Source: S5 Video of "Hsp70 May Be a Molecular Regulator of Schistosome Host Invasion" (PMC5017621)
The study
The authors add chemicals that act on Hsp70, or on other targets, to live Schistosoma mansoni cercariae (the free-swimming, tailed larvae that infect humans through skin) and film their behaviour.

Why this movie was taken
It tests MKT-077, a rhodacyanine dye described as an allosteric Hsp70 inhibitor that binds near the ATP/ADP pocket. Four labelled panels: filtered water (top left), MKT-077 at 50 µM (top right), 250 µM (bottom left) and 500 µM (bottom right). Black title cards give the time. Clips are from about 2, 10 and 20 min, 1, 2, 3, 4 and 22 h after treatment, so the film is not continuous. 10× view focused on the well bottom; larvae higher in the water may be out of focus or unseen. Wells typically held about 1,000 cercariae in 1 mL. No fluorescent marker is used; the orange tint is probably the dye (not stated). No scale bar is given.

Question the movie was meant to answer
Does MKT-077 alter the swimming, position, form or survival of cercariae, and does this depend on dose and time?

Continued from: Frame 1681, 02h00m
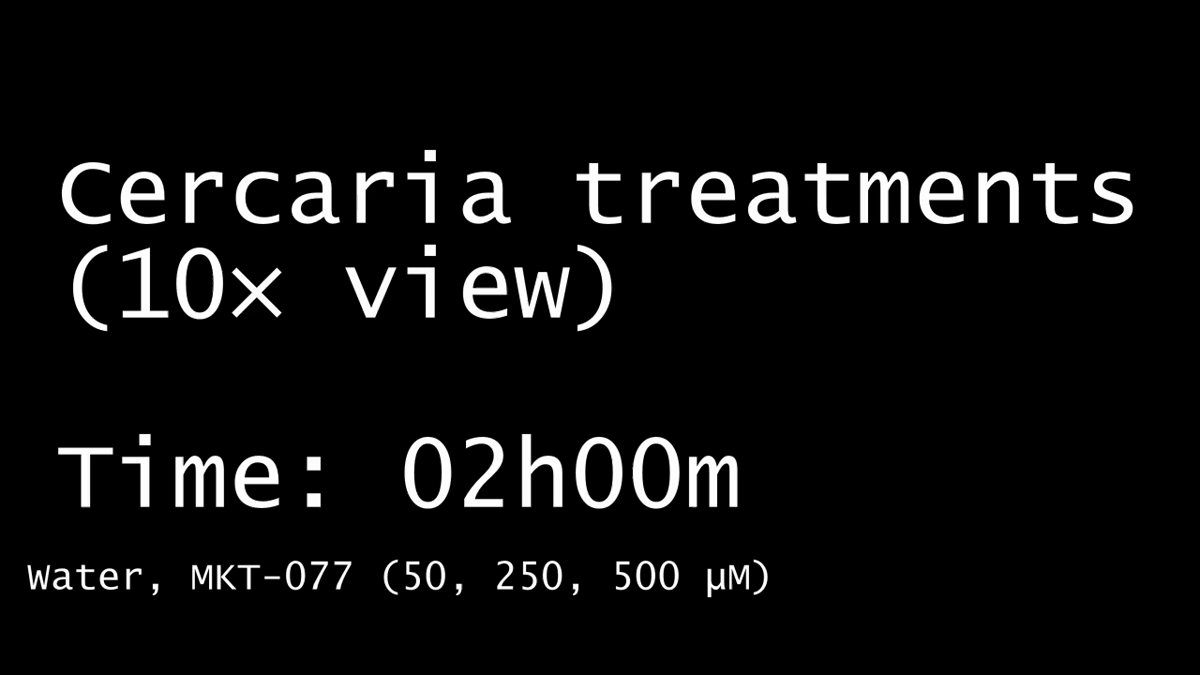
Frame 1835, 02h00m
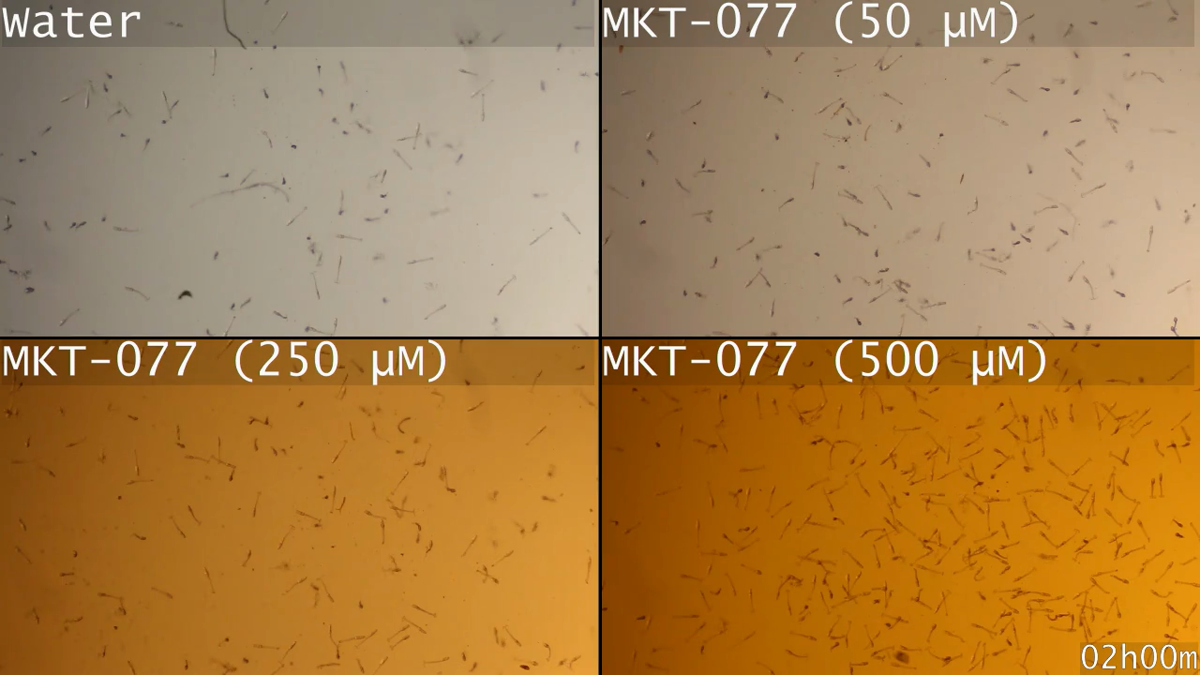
By 2 h the 500 µM larvae stand apart: they carpet much of the well bottom, mostly full-length and straight with tails attached, at roughly twice the number seen in any other well. This is the first hint that the top dose keeps more larvae down, as expected if tail muscle, its nerve drive or ATP supply can no longer lift them. Since they are spread out rather than heaped, sticking together is not needed to explain it, though an uneven gathering of larvae in this field could.

The dense 50 µM heap seen through 1 h is gone, leaving loose pairs, flat larvae and compact bodies much like the water well. The fibres that lay in that well at 1 h are gone from view too, so the field or the well contents moved between clips; the heap's loss therefore cannot be credited to larvae swimming off.

At 250 µM some larvae remain short or hooked, possibly from sustained contraction, while blurred neighbours lie above the focal plane, so the response is still mixed. Whether the 500 µM larvae still beat is not yet shown.

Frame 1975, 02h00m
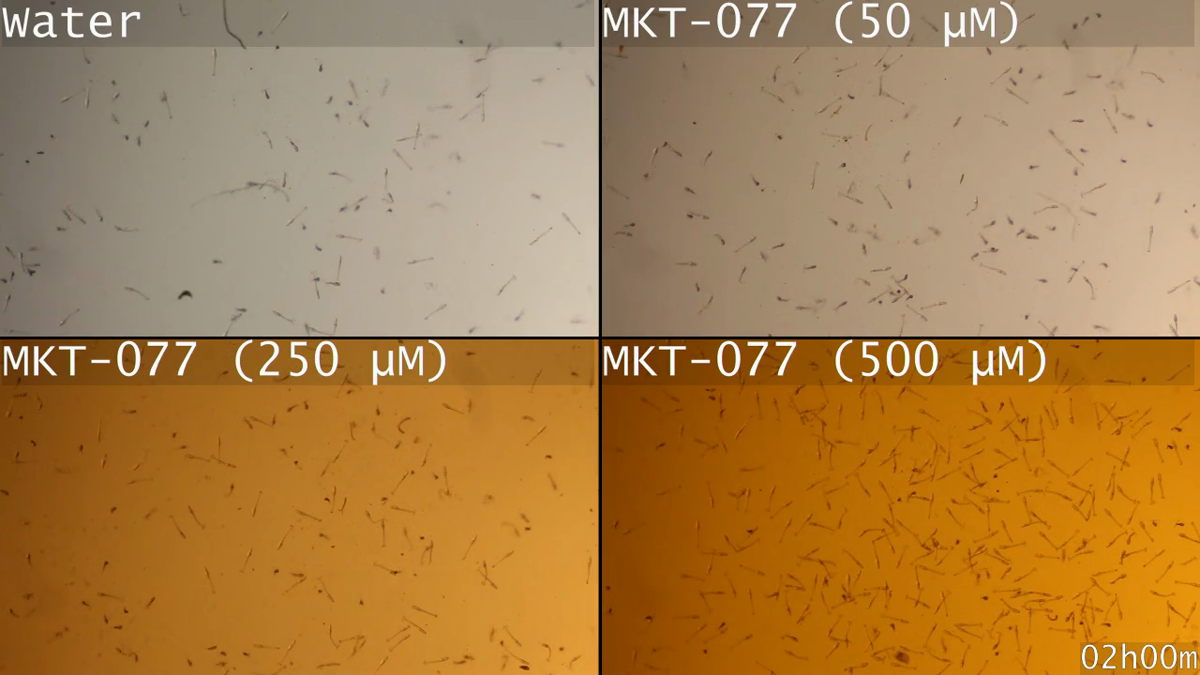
At 500 µM most larvae have now stopped leaving the bottom: across the carpet, full-length larvae keep their places and angles throughout this stretch, and only scattered compact ones turn or shift. Their crowding therefore reflects larvae staying down, even if uneven gathering adds to it.

At 50 µM larvae repeatedly turn, blur upward and are replaced, and a loose group rearranges, as in water. Over this stretch about four in ten larvae keep their place in both those wells, just over half at 250 µM, and more than eight in ten at 500 µM. Tail muscle, nerve drive and ATP supply clearly still work at 50 µM, so any impairment there at 20 min was temporary. At 250 µM many flat larvae stay while others move off or change posture, placing this well in between.

Dose thus begins to separate movement at 2 h. The slow onset would suit gradual dye build-up in mitochondria, which took about an hour in cultured carcinoma cells (PMC3355126), or loss of Hsp70 function, and cannot distinguish them. Straight, tailed, motionless larvae could be paralysed, exhausted or dead; small twitches may be missed at this magnification.

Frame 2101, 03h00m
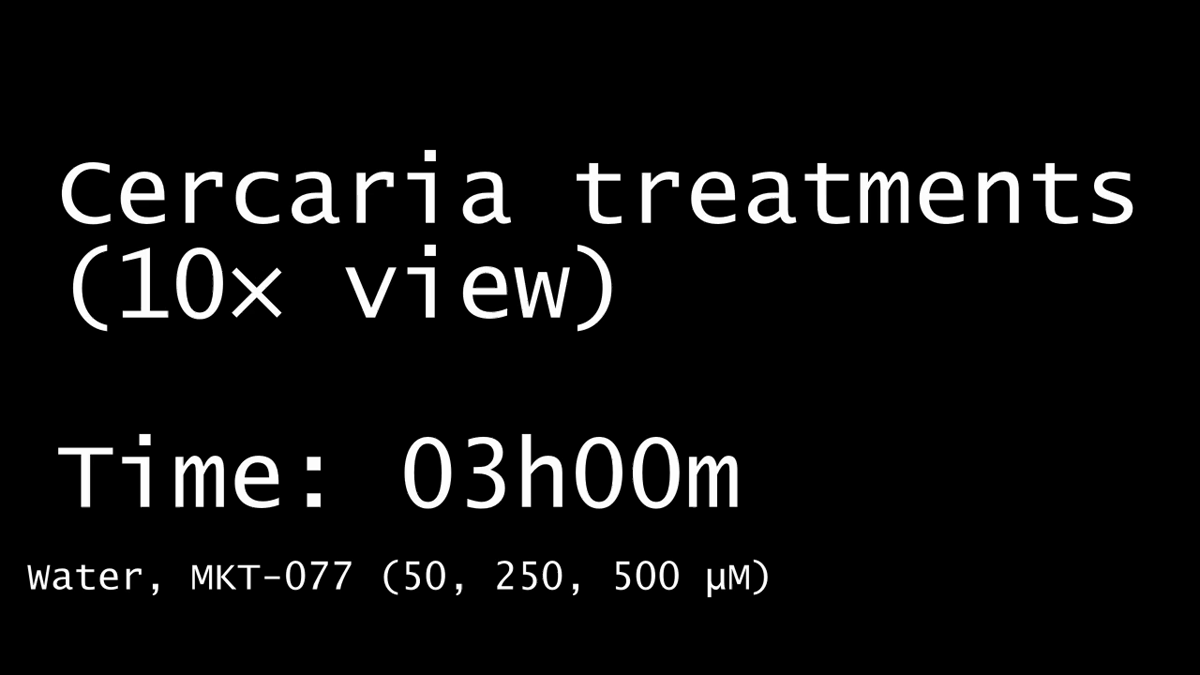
The 500 µM larvae stay down to the end of the 2 h clip: most full-length individuals keep their place and angle, and only a few compact ones turn or shift, so the dose separation holds but is not complete paralysis. In the closely followed part of the 50 µM well, compact larvae repeatedly turn, leave and are replaced, so their tails are at least as active as those of nearby water larvae, several of which lie flat and still while blurred neighbours pass.

At 250 µM a flat larva holds position throughout while compact ones below it rearrange. Across wells, then, compact larvae tend to be the movers and flat ones the stayers. High dose probably shifts more larvae into an inactive state that some controls also enter, through falling tail-muscle ATP, nerve drive or Hsp70 function.

The card marks 3 h. If damage is progressing, 250 µM should next come to resemble 500 µM; ordinary rest should be reversible.

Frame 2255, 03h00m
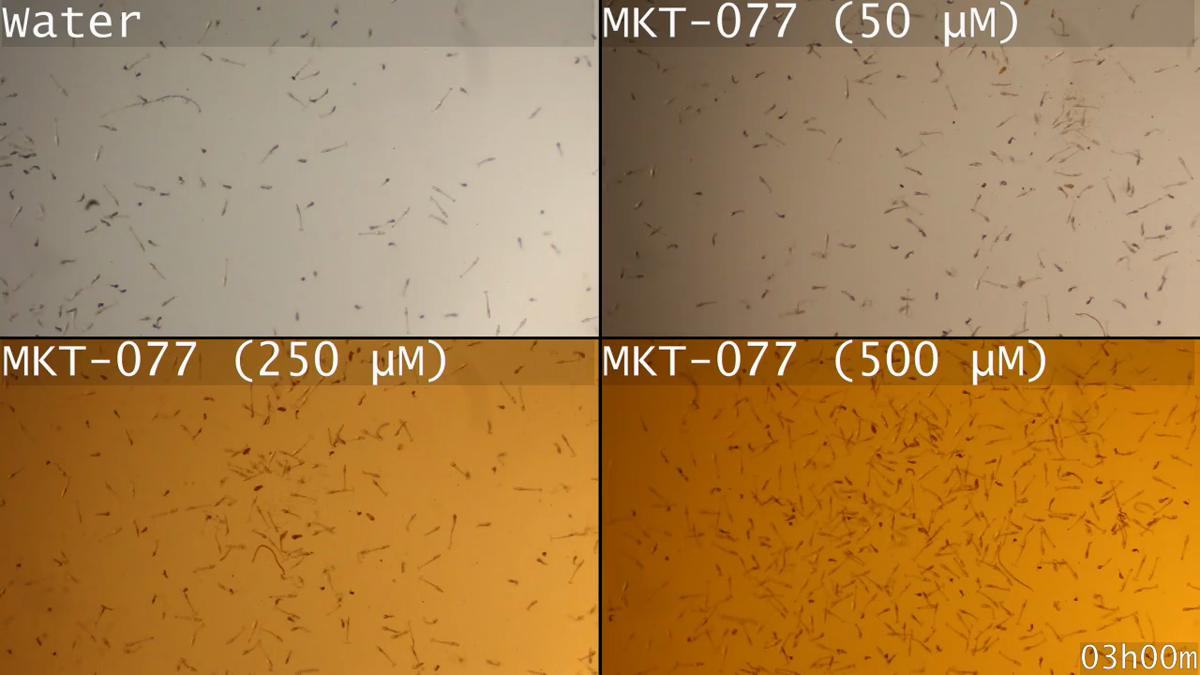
By 3 h the 500 µM larvae still carpet the bottom, mostly full-length and tailed, with scattered compact bodies among them. Persistence of this carpet an hour after it first appeared favours a lasting loss of lift over a brief rest, though individuals cannot be followed across the unfilmed gap and uneven gathering remains possible.

A few larvae at every dose now look different in kind: plump, oval, strongly tinted bodies, several with no visible tail. About five lie around the loose central group at 250 µM, with two or three each at 50 and 500 µM; water shows almost none. They have probably filled with dye because the tegument no longer excludes it or mitochondria have concentrated it, and may be the first larvae to fail.

At 250 µM settled larvae also look more numerous than at 2 h, yet still much sparser than at 500 µM. The 50 µM larvae stay scattered, with many short or curved bodies and some blurred ones, while water also holds numerous flat larvae, so ordinary settling with age probably contributes everywhere. Slowly falling tail-muscle ATP, nerve drive or Hsp70 function could each produce this graded pattern; most larvae keep their tails and outlines, and the rest of the clip must show who still beats.

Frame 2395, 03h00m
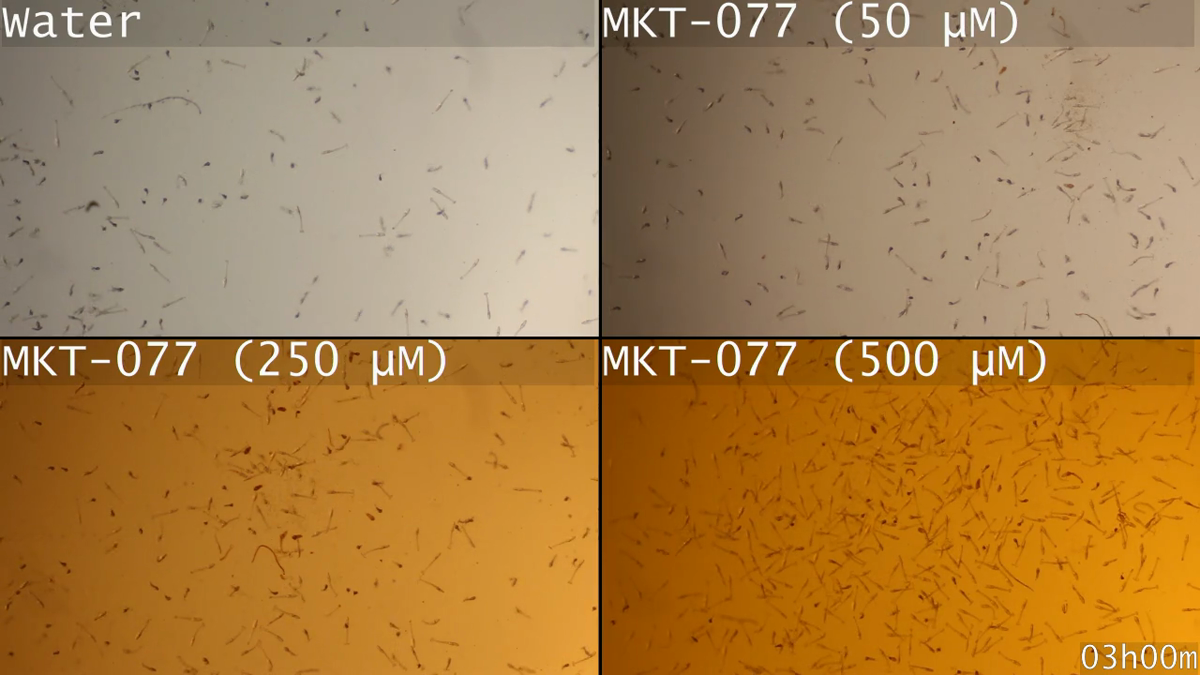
At 500 µM most of the carpet stays down at 3 h, but it is not static. About four in five larvae keep their place over this stretch, against about a third in water; the rest, often dark, compact or curved, turn or shift, and more of them are in the crowded part. The well is therefore not wholly dead, but most larvae no longer swim up, or do so too rarely to catch here.

At 50 µM larvae keep turning, leaving and arriving around a few flat individuals that stay put, much as in water, so their tail muscle still has usable ATP and nerve drive. At 250 µM several bent or compact larvae near the central group change place while many flat neighbours hold. My prediction that this dose would come to resemble 500 µM is thus only weakly supported so far.

A dose threshold between individuals, with each larva failing once dye uptake exceeds what its mitochondria or Hsp70 can tolerate, could explain the mixture, including the few swollen, strongly tinted bodies beside active neighbours. That is a guess: motionless larvae might be paralysed or dead, and some controls rest equally still.

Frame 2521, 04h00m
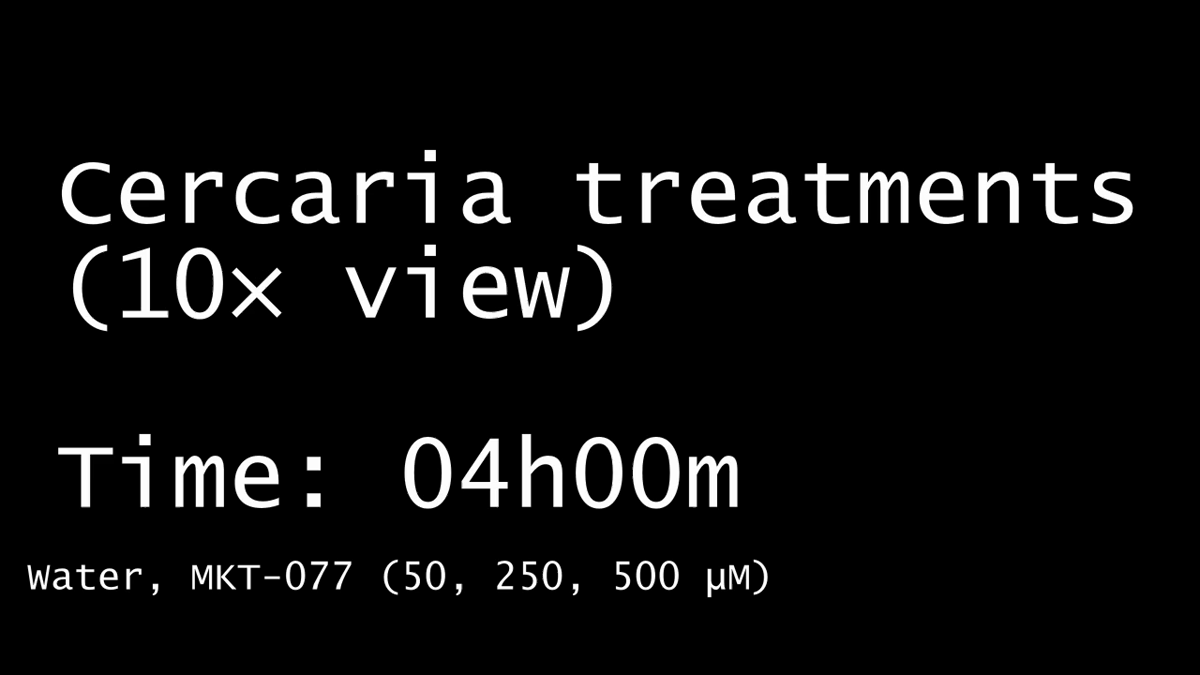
The 3 h clip ends with the dose separation intact. At 500 µM about two thirds of the carpet keeps its place from start to end, while scattered larvae within it and along its edge turn, curve or shift, so a minority still contract their muscles. At 50 µM compact larvae repeatedly turn, leave and are replaced, and one appears full-length late on, while a flat group nearby stays put. Water larvae show the same mixture, and in both wells only about a third keep their place. At 250 µM, where somewhat under half do, bent and compact larvae regroup beside a flat one that never moves.

The carpet's persistence argues against a brief shared rest, because resting cercariae should take off at intervals, as those at 50 µM do. Many 500 µM larvae have probably lost the tail-muscle ATP, nerve drive or chaperone support needed for swimming bursts. Cercarial tails are rich in mitochondrial proteins (PMC8275615), so swimming would be an early casualty of energy failure. Apart from a few swollen, tinted bodies, they remain whole.

The card marks 4 h and shows no larvae. Progressive toxicity predicts fewer movers at 500 µM and a denser, stiller 250 µM well; a stable effect predicts little change.

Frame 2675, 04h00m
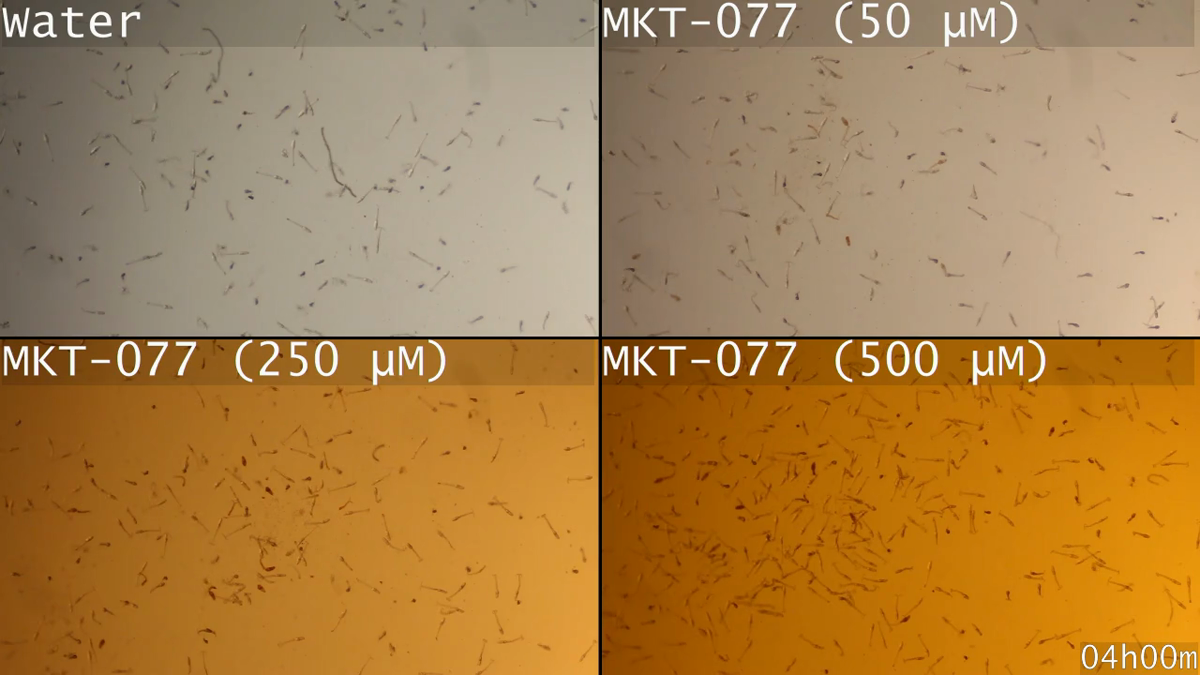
At 4 h the settled larvae form a dose series, and some are visibly failing at every dose. They are sparse in water and at 50 µM, denser at 250 µM around a loose central group, and densest at 500 µM, where mostly full-length larvae still carpet the bottom. Gradual dye build-up that drains tail-muscle ATP would give this order, as would slow loss of Hsp70 function, and uneven gathering could exaggerate it.

Plump, strongly tinted bodies are now clear at all three doses and absent from water. In the pale 50 µM water around eight stand out, most of them ovals without a visible tail, beside slim, untinted, tailed neighbours. The lowest dose is therefore not harmless: a minority have taken up dye, through a leaky tegument or into mitochondria, and some have probably shed their tails. Similar dark, swollen bodies lie among the 250 and 500 µM larvae.

Some 250 µM larvae are hooked or strongly curved, while most at 500 µM are straighter. Curving may mark muscle that can still contract, but one view cannot separate active bending from a fixed cramp. Most larvae still keep their tails, and only the rest of the clip can show whether 250 µM larvae have stilled as well as settled.

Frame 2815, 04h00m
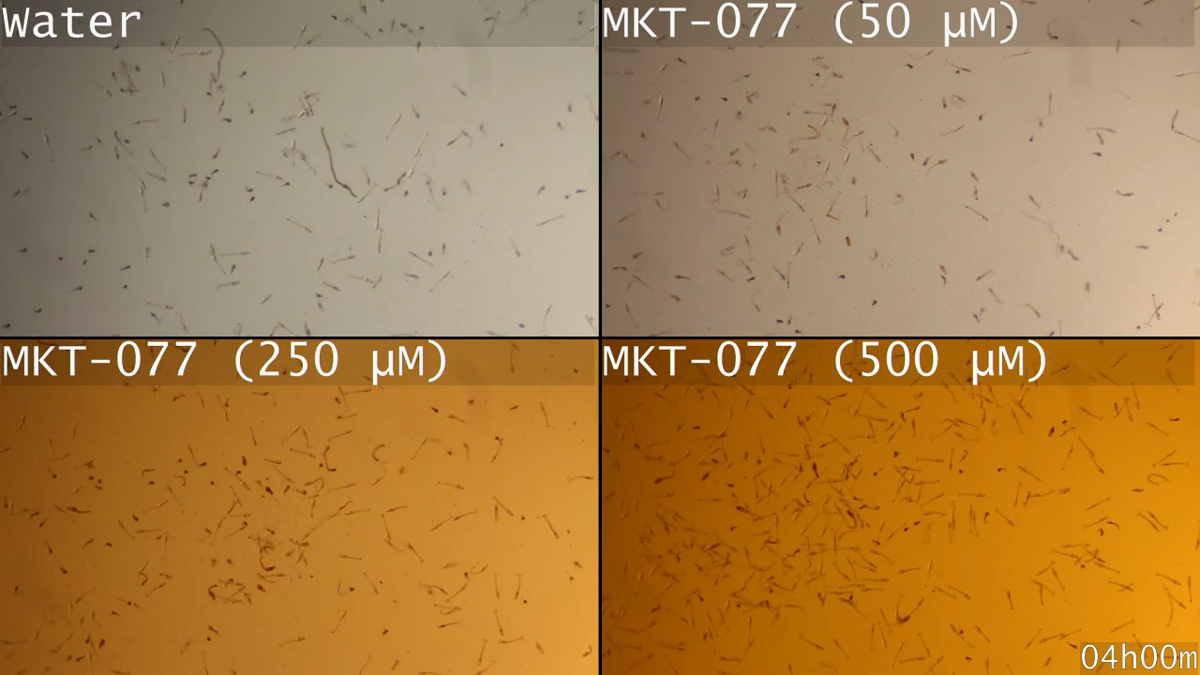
The 250 µM larvae have settled without going still at 4 h. Around their loose central group, compact larvae change place and angle, and a lower cluster opens into a rough ring and then holds, while the dark, hooked or swollen bodies beside it and many flat neighbours keep position. Larval density therefore overstates paralysis at this dose. Muscle still contracts in some larvae, perhaps too weakly or too rarely to lift them for long.

At 500 µM many flat larvae, especially away from the dense part, keep their place and angle, but a few dark compact ones turn or shift, and larvae inside the crowd regroup. A few active larvae could be pushing inert neighbours there, so the crowd's motion need not mean that most of its members are active.

The 50 µM well is no longer quite like water. Its untinted larvae keep turning, leaving and arriving, but the tinted, swollen ones stay put, and more larvae overall keep their places than in water, chiefly around the loose group. Dye uptake thus goes with stillness in individual larvae. The graded loss still fits a partial fall in tail-muscle ATP, nerve drive or Hsp70 function, and surviving movement means that neither higher dose has killed the whole population.

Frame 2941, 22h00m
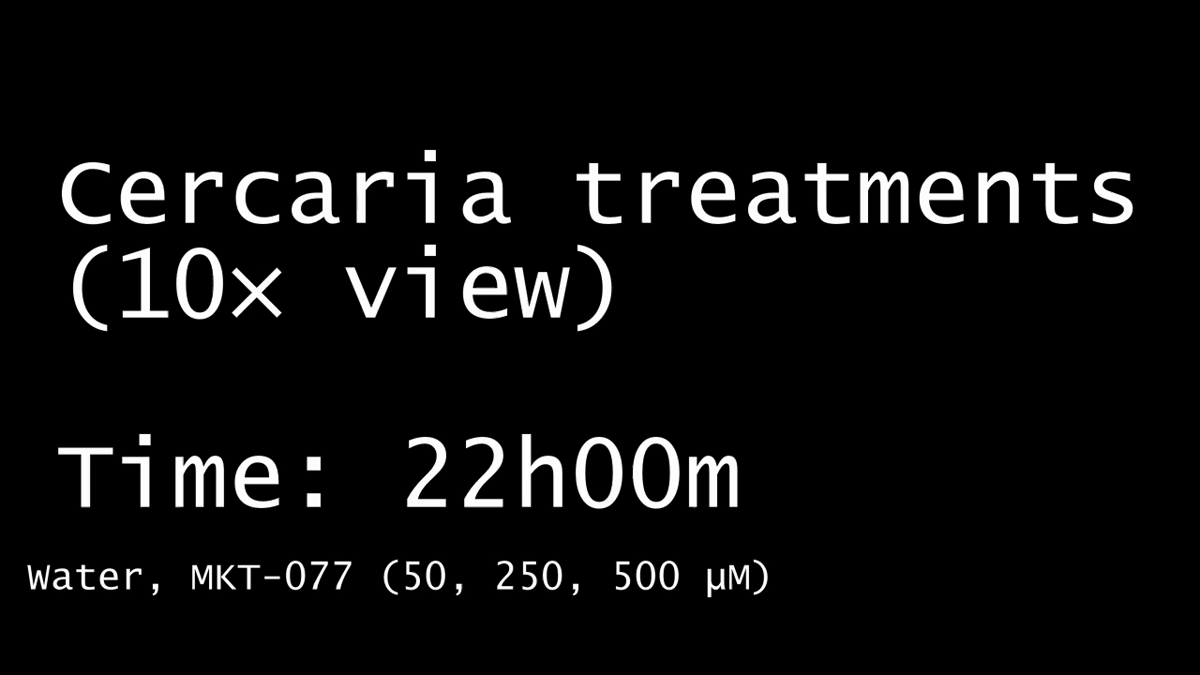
To the end of the 4 h clip, every dose holds more larvae in place than water does: about three in ten stay put in water, and half to six in ten at 50, 250 and 500 µM. None of the wells is fully still. In water, compact larvae repeatedly turn, leave and are replaced, while a touching flat pair keeps its place throughout. At 250 µM compact larvae move among flat neighbours that hold, and the darkest, swollen bodies do not move. The 500 µM carpet persists, with rearrangement mainly in its crowded part. Some treated larvae therefore still have enough ATP and nerve drive to contract.

The card marks 22 h, so 18 h went unfilmed. Cercariae do not feed, and from other work most exhaust their glycogen within about a day or so; water larvae should be failing too. Only a difference beyond that ageing can be assigned to MKT-077. Lasting toxicity predicts more tinted, still or broken larvae at every dose while some controls still move; a reversible effect predicts similar wells. Either outcome would leave Hsp70 and mitochondrial causes unresolved.

